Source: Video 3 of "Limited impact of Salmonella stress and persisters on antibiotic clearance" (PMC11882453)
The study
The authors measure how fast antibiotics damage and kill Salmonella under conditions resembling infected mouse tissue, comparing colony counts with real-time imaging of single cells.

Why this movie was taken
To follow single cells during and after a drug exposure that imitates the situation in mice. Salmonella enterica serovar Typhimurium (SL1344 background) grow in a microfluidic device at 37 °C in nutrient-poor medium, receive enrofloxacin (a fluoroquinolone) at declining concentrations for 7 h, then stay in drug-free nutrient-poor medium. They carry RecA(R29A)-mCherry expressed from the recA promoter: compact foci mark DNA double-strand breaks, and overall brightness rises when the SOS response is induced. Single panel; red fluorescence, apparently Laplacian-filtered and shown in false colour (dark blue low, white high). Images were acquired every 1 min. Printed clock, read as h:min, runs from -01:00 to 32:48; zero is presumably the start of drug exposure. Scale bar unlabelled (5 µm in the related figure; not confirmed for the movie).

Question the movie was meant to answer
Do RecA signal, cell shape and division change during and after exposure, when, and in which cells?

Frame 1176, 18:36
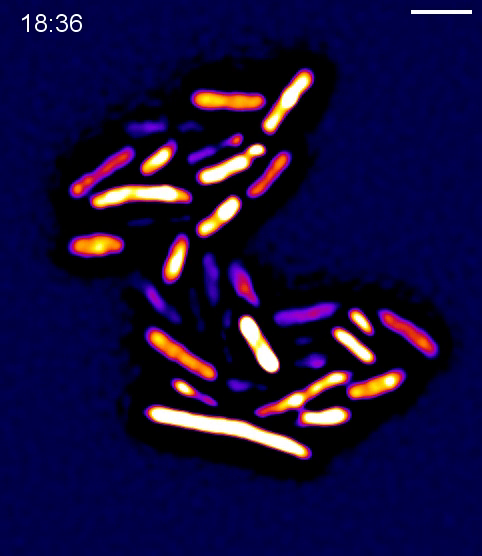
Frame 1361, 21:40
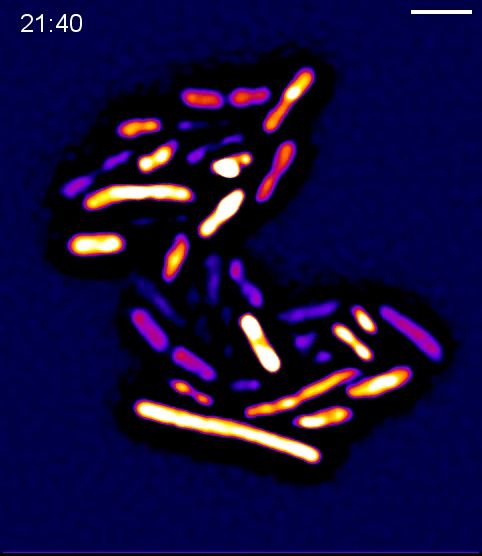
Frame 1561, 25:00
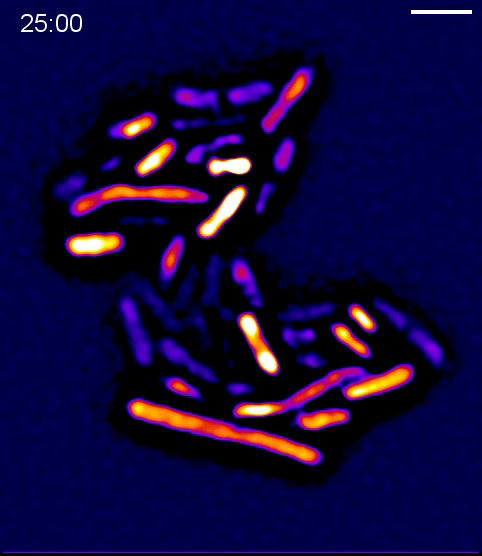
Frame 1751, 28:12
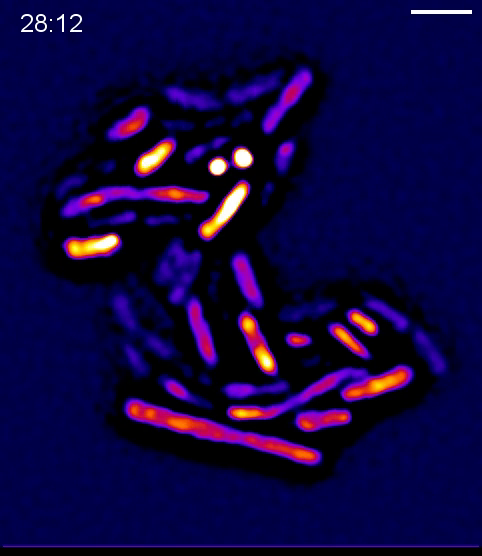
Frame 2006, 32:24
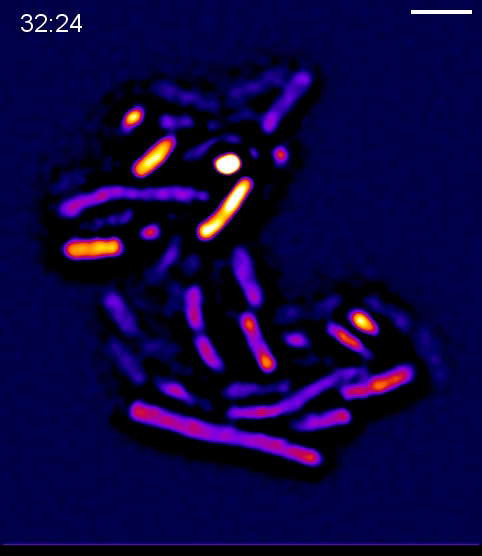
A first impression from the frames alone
One division under maximal SOS gives sisters with opposite fates. Seen: the still-saturated cell splits between about 15:44 and 16:20. The outer daughter falls steadily, constricts at 22:12, is two by 22:48 and dims further. The inner daughter stays saturated to 32:48 without clear division. Established: SulA normally blocks division during SOS. In E. coli, fluoroquinolone-damaged filaments can release daughters that recover. Inference: division may have given one sister a repaired chromosome and the other the unrepaired damage, acting as a damage-sorting step. Chance differences in repair after division are the alternative. Saturation hides how much RecA each sister inherited.

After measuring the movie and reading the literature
Sisters of one damaged Salmonella diverge after division
In one heavily damaged Salmonella cell that divided as its DNA-damage alarm was fading, one daughter kept fading and divided again, while the other switched the alarm back on and, though still growing, had not divided 16 hours later.

First, what could not be tested. Whether damage is sorted at division needs unclipped RecA signal, a DNA label and many divisions. The movie offers one clipped event and no DNA label.

The observation itself holds, with a correction. A single Salmonella gains a RecA focus at about 04:28, turns on SOS and becomes a long, display-saturated rod. Signal at its future septum fades gradually between about 15:55 and 16:43, leaving two nearly equal cells. It is a genuine division. It did not happen at maximal SOS: the mother was already dimming, and both sisters went on dimming until about 17:06. Then they parted. The outer fell from 174 to about 110 and divided at 22:12-22:42. The inner rose from 170 to 211 by 19:54 and was still partly clipped and undivided at 32:42. Their lengths grew alike until 21:54. Other bright cells were stable, so focus or scaling is not the cause.

Is this special to division? The evidence leans against. One of six measurable pairs diverged within 4 h, but only three of the other five were followed for 2 h or more, and all their mothers were dimmer. At +1 h the pair is not clearly outside the others. A search of 27 long tracks found two strong relapses; one is a daughter of the 12.1 h division that dimmed, gained a fresh focus at about 20 h and lit up again. The inner sister's own dip is too shallow to be flagged by that search. One daughter of the outer sister held a late focus too. Thus three of six pairs eventually had one sister with new or renewed damage signal. The paper's own rate of delayed breaks, 0.07 per h for about 14 h after drug, would make roughly one early divergence among six pairs unsurprising, if it applies to such cells.

A patch in the inner sister's septum-side half, visible before the rise, keeps an inherited or division-made break possible, but the outer sister was uneven as well. I favour a new break around or after division, at only about 45%.

Video 2 contains one similar lineage, judged by eye. The source paper shows this colony in Fig. 3e and pools cells in its counts; I found no sister comparison. Low-SOS dividing and high-SOS arrested lineages are known in E. coli, as are dividing fluoroquinolone-treated filaments. What remains is one well-described example, not a mechanism.

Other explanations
1) Inherited unrepaired break, division as sorting (first reader), about 20%: for, septum-side patch from the first unsaturated frames; against, both sisters dim first, the outer sister is uneven too, mother clipped, one event. 2) Break made by septum closure on unresolved DNA, about 10%: for, patch beside the septum; against, no DNA label. 3) Ordinary scatter in SOS switch-off, about 20%: for, the dip is shallow, +1 h differences overlap other pairs, and 7 of 27 long tracks show weak rebounds; against, clipped area rises from 0.08 to 0.47 and stays high for hours. 4) Artefact (focus, halo, two touching cells), about 5%: against, gradual neck, continuous profile, stable control cells.

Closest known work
Nearest opened: PMC9136515 (passages): E. coli with replication-dependent breaks has low-SOS dividing and high-SOS arrested lineages with slow switching back. Same: two outcomes, break-driven. Differs: chronic breaks, and the sister was discarded in tracking. PMC6414640 (opened, passages): ofloxacin persisters of E. coli filament under SOS, then septate into several viable progeny; individual sister fates not compared in the passages read. PMC11882453 (source, opened): same cells, pooled counts only. PMC11077951 (opened, searched words absent; abstract only): chromosome copy number and fluoroquinolone persistence. PMC7927188 (Raghunathan 2020, asymmetric chromosome segregation and division in damage-induced filaments): could not be opened, possibly the true nearest. Left as new: one described example of SOS returning in one sister after division in starved Salmonella.

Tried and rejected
Rejected: two cells mistaken for one; drift, bleaching or rescaling; division under maximal SOS; faster growth dilution as sole cause (lengths grow alike). Came out against a special role of division: relapse search, 2 of 27 long tracks at the strict cutoff, inner sister itself not flagged; late new foci in two other pairs. Withdrawn from my first version: 'four pairs for about 3 h' (two for 3-4 h, one for 2 h), 'most' mothers dimmer (all were), and a 75% statement that lumped inherited, new and division-made breaks. One script aborted part-way; its control was rerun in a check. Pair detection misses dim or touching cells, so no frequency is claimed.

